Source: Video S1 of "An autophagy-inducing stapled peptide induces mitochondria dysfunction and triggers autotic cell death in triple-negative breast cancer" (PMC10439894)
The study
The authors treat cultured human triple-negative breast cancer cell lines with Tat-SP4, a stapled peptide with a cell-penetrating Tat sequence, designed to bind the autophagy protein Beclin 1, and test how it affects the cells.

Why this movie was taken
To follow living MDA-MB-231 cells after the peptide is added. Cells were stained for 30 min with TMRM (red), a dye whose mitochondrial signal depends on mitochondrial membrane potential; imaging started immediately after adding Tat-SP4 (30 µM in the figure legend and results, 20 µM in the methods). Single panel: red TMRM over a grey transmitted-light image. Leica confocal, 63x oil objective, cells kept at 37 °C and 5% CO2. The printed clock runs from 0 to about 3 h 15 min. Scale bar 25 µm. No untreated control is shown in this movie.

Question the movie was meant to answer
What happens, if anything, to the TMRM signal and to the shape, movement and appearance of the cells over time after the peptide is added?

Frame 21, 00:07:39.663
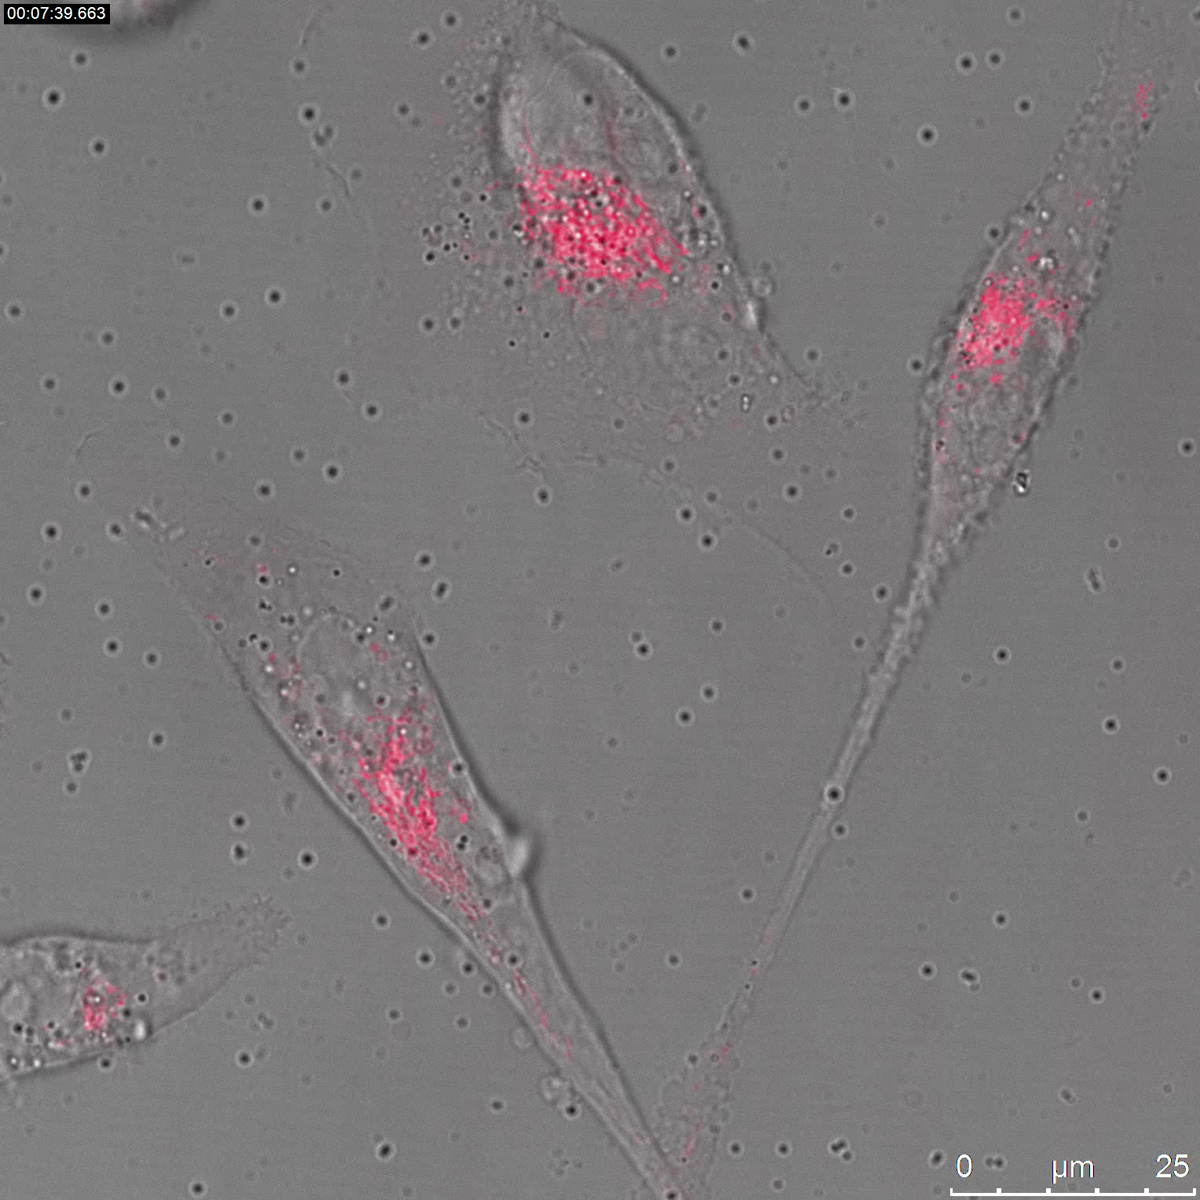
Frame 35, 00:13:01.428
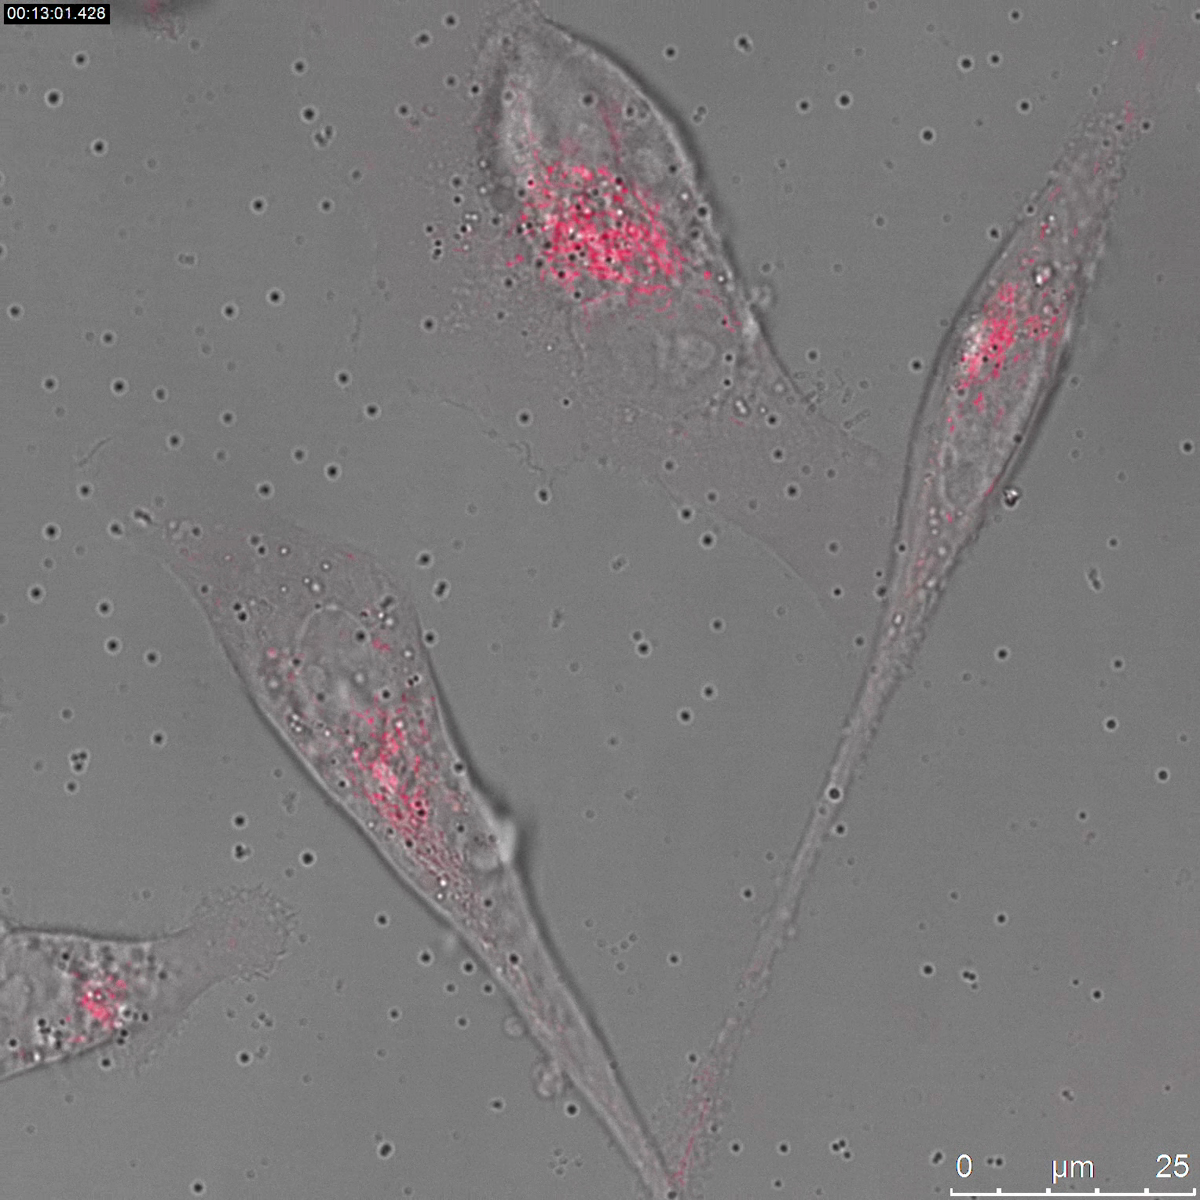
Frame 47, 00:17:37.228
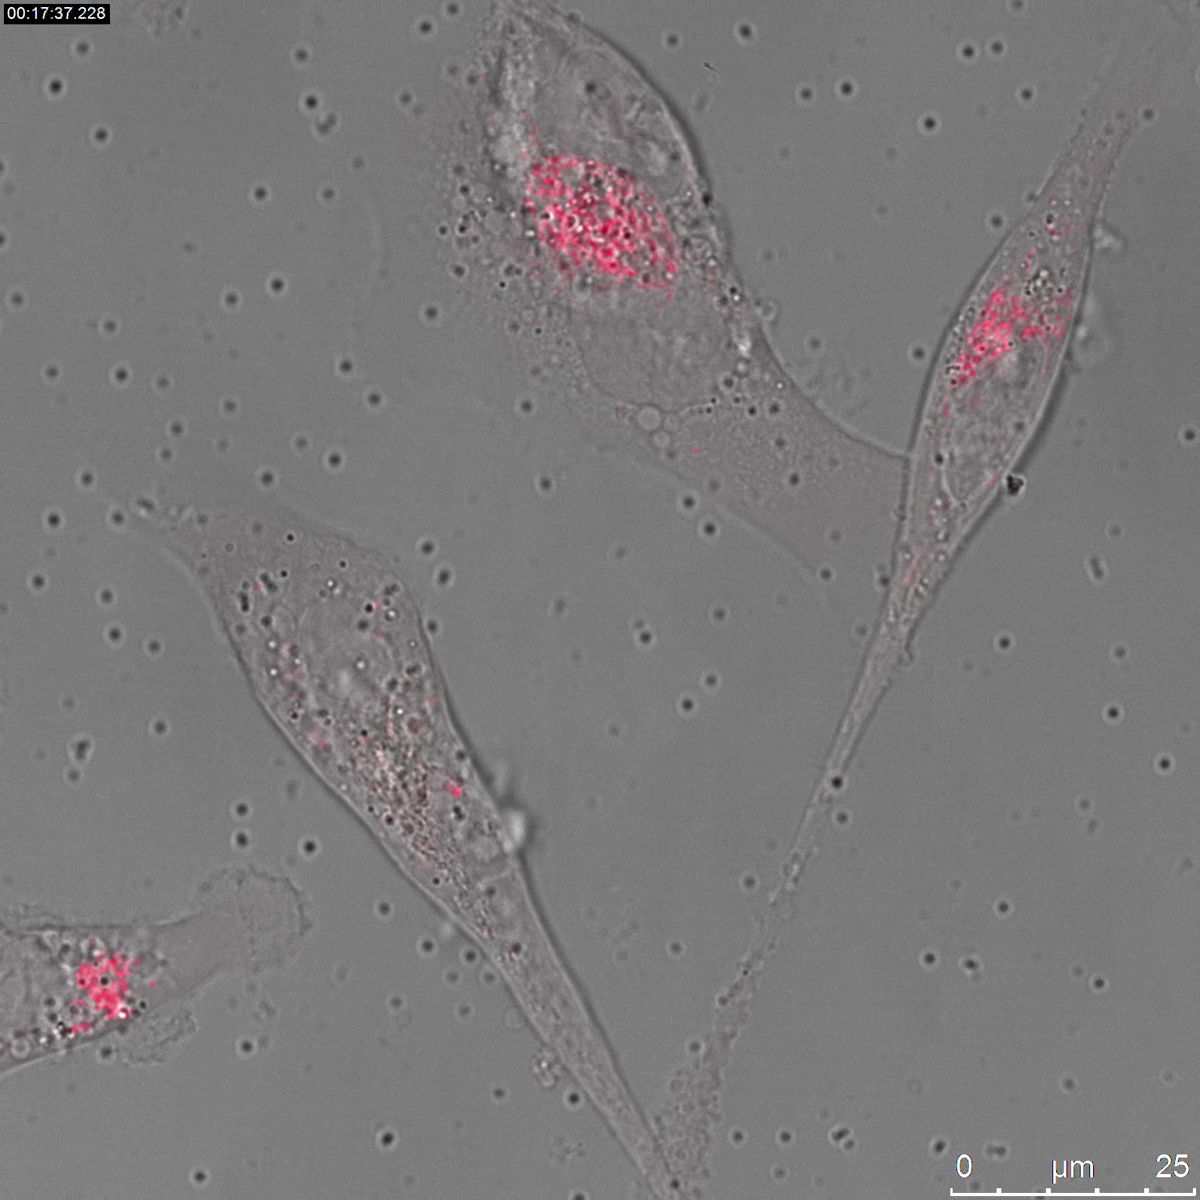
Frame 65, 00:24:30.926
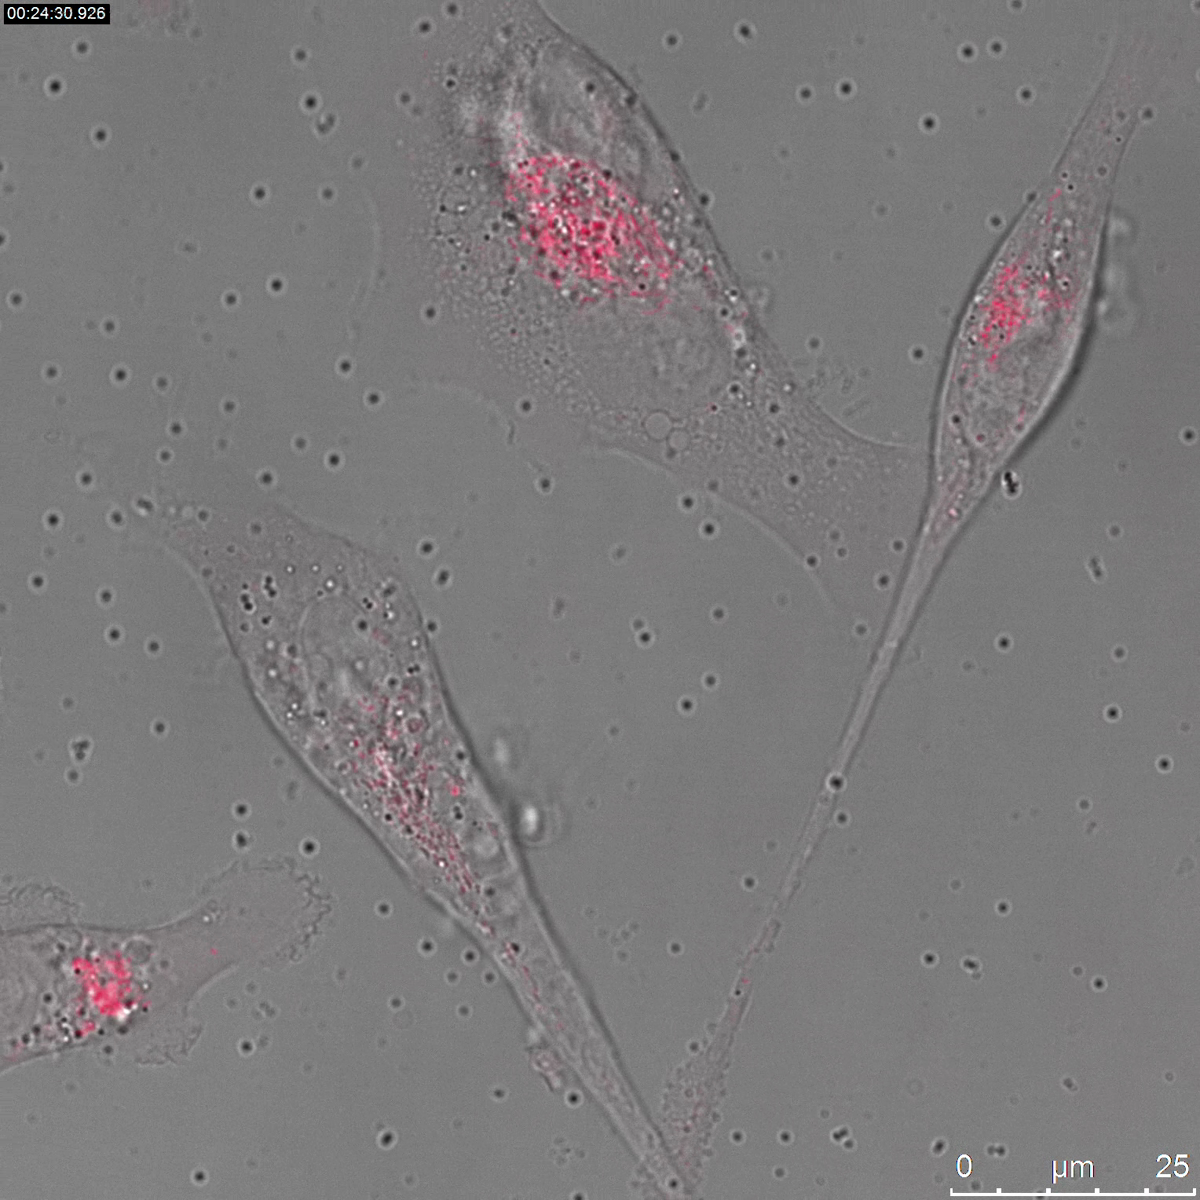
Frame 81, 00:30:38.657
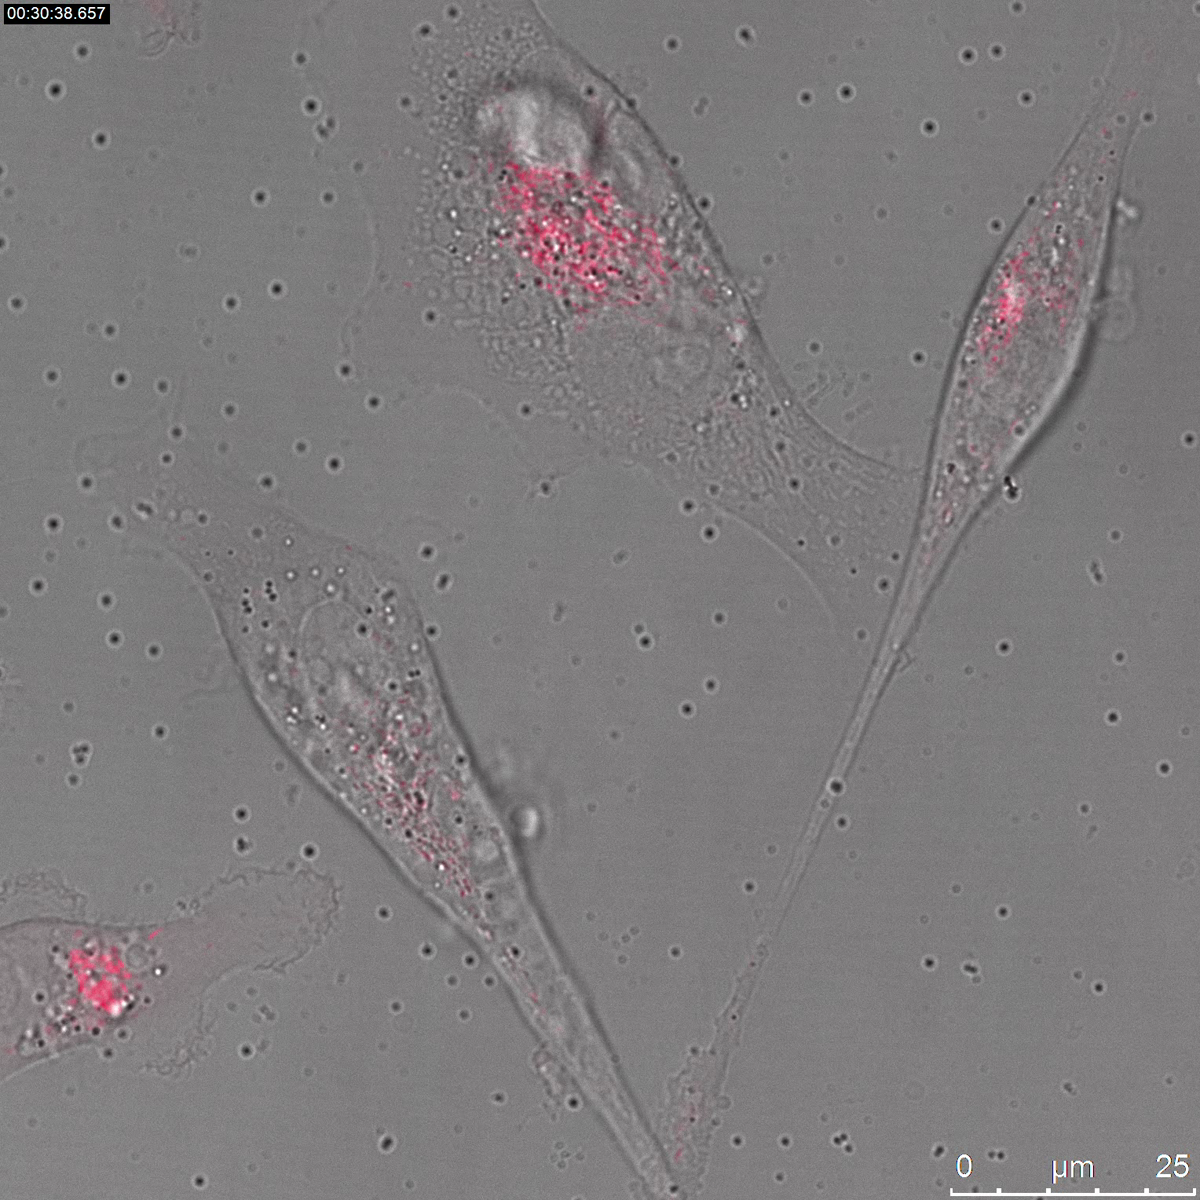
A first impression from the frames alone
Each cell loses TMRM in its own abrupt episode, and physical contact does not synchronise them. Frames: the far spindle drops at about 8-21 min while the edge cell brightens. The adjacent spindle (35-40 min) and edge cell (32-46 min) follow, and the broad cell falls mainly at 54-70 min. The broad cell and adjacent spindle touch throughout, yet they drop about 20 min or more apart. Knowledge: uniform bleaching or a shared dye change should give parallel curves, whereas a threshold event inside each cell gives staggered steps. Inference: each cell may tip when its own peptide load or respiratory reserve crosses a limit, with no spread through contacts. Focus drift distorts single steps but does not easily make neighbours move in opposite directions.

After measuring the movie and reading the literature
Cells lose mitochondrial dye at different times
In one movie of four peptide-treated cancer cells, one cell lost the red dye that reports mitochondrial charge clearly first and one clearly last, but with no untreated movie the cause is untested, one cell's apparent brightening was a focus shift, and most losses were gradual rather than abrupt.

Limits first: this is one movie of four cells with no untreated illuminated control, so what causes the timing cannot be tested. Some measurements also go against the reader's version.

What stands is narrower. After Tat-SP4 the far spindle loses TMRM first and the broad cell last. At one focus setting, at 16-20 minutes, the far spindle holds 5% of its maximum against 44-85% in the other three; at 44-48 minutes the broad cell holds 53% against 3-7%. These two placings hold in five of five intensity measures. The order of the adjacent spindle and edge cell does not: their half-times overlap. In the far spindle, threads that are presumably mitochondria stay visible while their red disappears between 11.5 and 17.6 minutes. Coarser texture is kept in two more cells; the fourth was uninformative. Shared bleaching or focus alone does not explain this.

The edge cell's brightening was offered as proof against an artefact, but it is one. Its red rises, falls and rises again at frames 31, 33 and 39 as debris rings change with focus.

"Abrupt" fits one cell of four, plus a late phase of another. The broad cell needs about 30 minutes to go from 90% to 10% of its 50-minute level and the edge cell about 25. The adjacent spindle's perinuclear signal fell 81% between 15 and 25 minutes, partly returned, then fell again at 35-40. The broad and adjacent cells regain some signal even at matched focus, so either the focus measure is incomplete or the loss is not one-way.

On contact the count is one against one: the broad and adjacent cells are out of step, while the adjacent and far spindles, which appear to meet at their tips, fall in overlapping periods.

The paper reports gradual loss and rupture beyond about 50% loss, without per-cell timing. Its Fig. 5a shows one neighbour red and the other nearly dark at 40 minutes, and Fig. 6a shows two TMRM populations at 40 µM. The nearest paper, on pancreatic cells, states that the subpopulation with complete loss grows with dose; hepatocytes after ethanol show opposite states in neighbours.

I give about 65% to cell-to-cell timing of peptide-linked depolarisation and 15-20% to light damage. Peptide load, respiratory reserve and a threshold were not measured. Many cells with z-stacks, vehicle and Tat-SC4 controls and labelled peptide would decide.

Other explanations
1. Laser phototoxicity tipping cells at different times (TMRM plus light). No untreated illuminated movie excludes it; the peptide acts without imaging (Fig. 6a, 6f), which does not show that it set this timing. About 15-20% as main cause.
2. Focus drift and cell movement. For: proven for the edge-cell rise and the shared 4-7 min dip, and likely in the broad-cell 40-50 min hump and adjacent-spindle rebound. Against as sole cause: order of first and last cell at matched focus in 5 of 5 measures and far-spindle threads in view. About 8%.
3. Uniform bleaching or washout. A slow shared component is likely (background red 2.3 to about 0 by 15 min, though stepped by compression). Cannot explain far-first, broad-last. About 3% as sole cause.
4. Plasma-membrane depolarisation, rupture or dye efflux lowering TMRM without a primary mitochondrial event. Untested; about 5-10%.
5. Display floor and compression. They change steepness and half-times strongly (edge cell 18.8-37.9 min by measure) but not which cell is first at 16-20 min or last at 44-48 min.

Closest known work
Nearest: PMC9913477 (opened), same group and peptide, pancreatic cancer lines: the subpopulation of cells with complete loss of mitochondrial potential grows with dose. Same: only part of a treated population has lost potential at a given time. Differs: flow snapshot at 1 h. Left as new: order and duration in 4 followed cells of one MDA-MB-231 movie.

PMC3950152 (passages opened): ethanol depolarises individual mouse hepatocytes all-or-none, adjacent cells often opposite, attributed to different thresholds. Same logic including neighbours; other toxin, tissue and reversible.
PMC12736451 (passages opened): same peptide in lung cancer cells, dose-dependent TMRM loss by flow; no per-cell TMRM course in the passages found.
PMC5520905 (passages opened): single-cell TMRM with heterogeneous responses after cytochrome-c release.
PMC11094676 (passages opened): bacteria die at different times after threshold polymer adsorption; analogy only.
PMC4244163, PMC9146742 (abstracts only): light on TMRM can itself depolarise mitochondria; supports the phototoxicity rival.

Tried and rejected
Nine fixed debris positions: small image shifts made the profile jump; replaced by per-frame debris detection. Background-subtracted unclipped red: background colour is stepped by compression. Steepest slope as onset: for the broad and far cells it lands on the shared 3-4 min focus dip. Exact half-times: depend on the red threshold, so only first and last cell are claimed. Adjacent-spindle texture test: crop missed the mitochondria. Duplicates and saturation: none found that explain the falls.

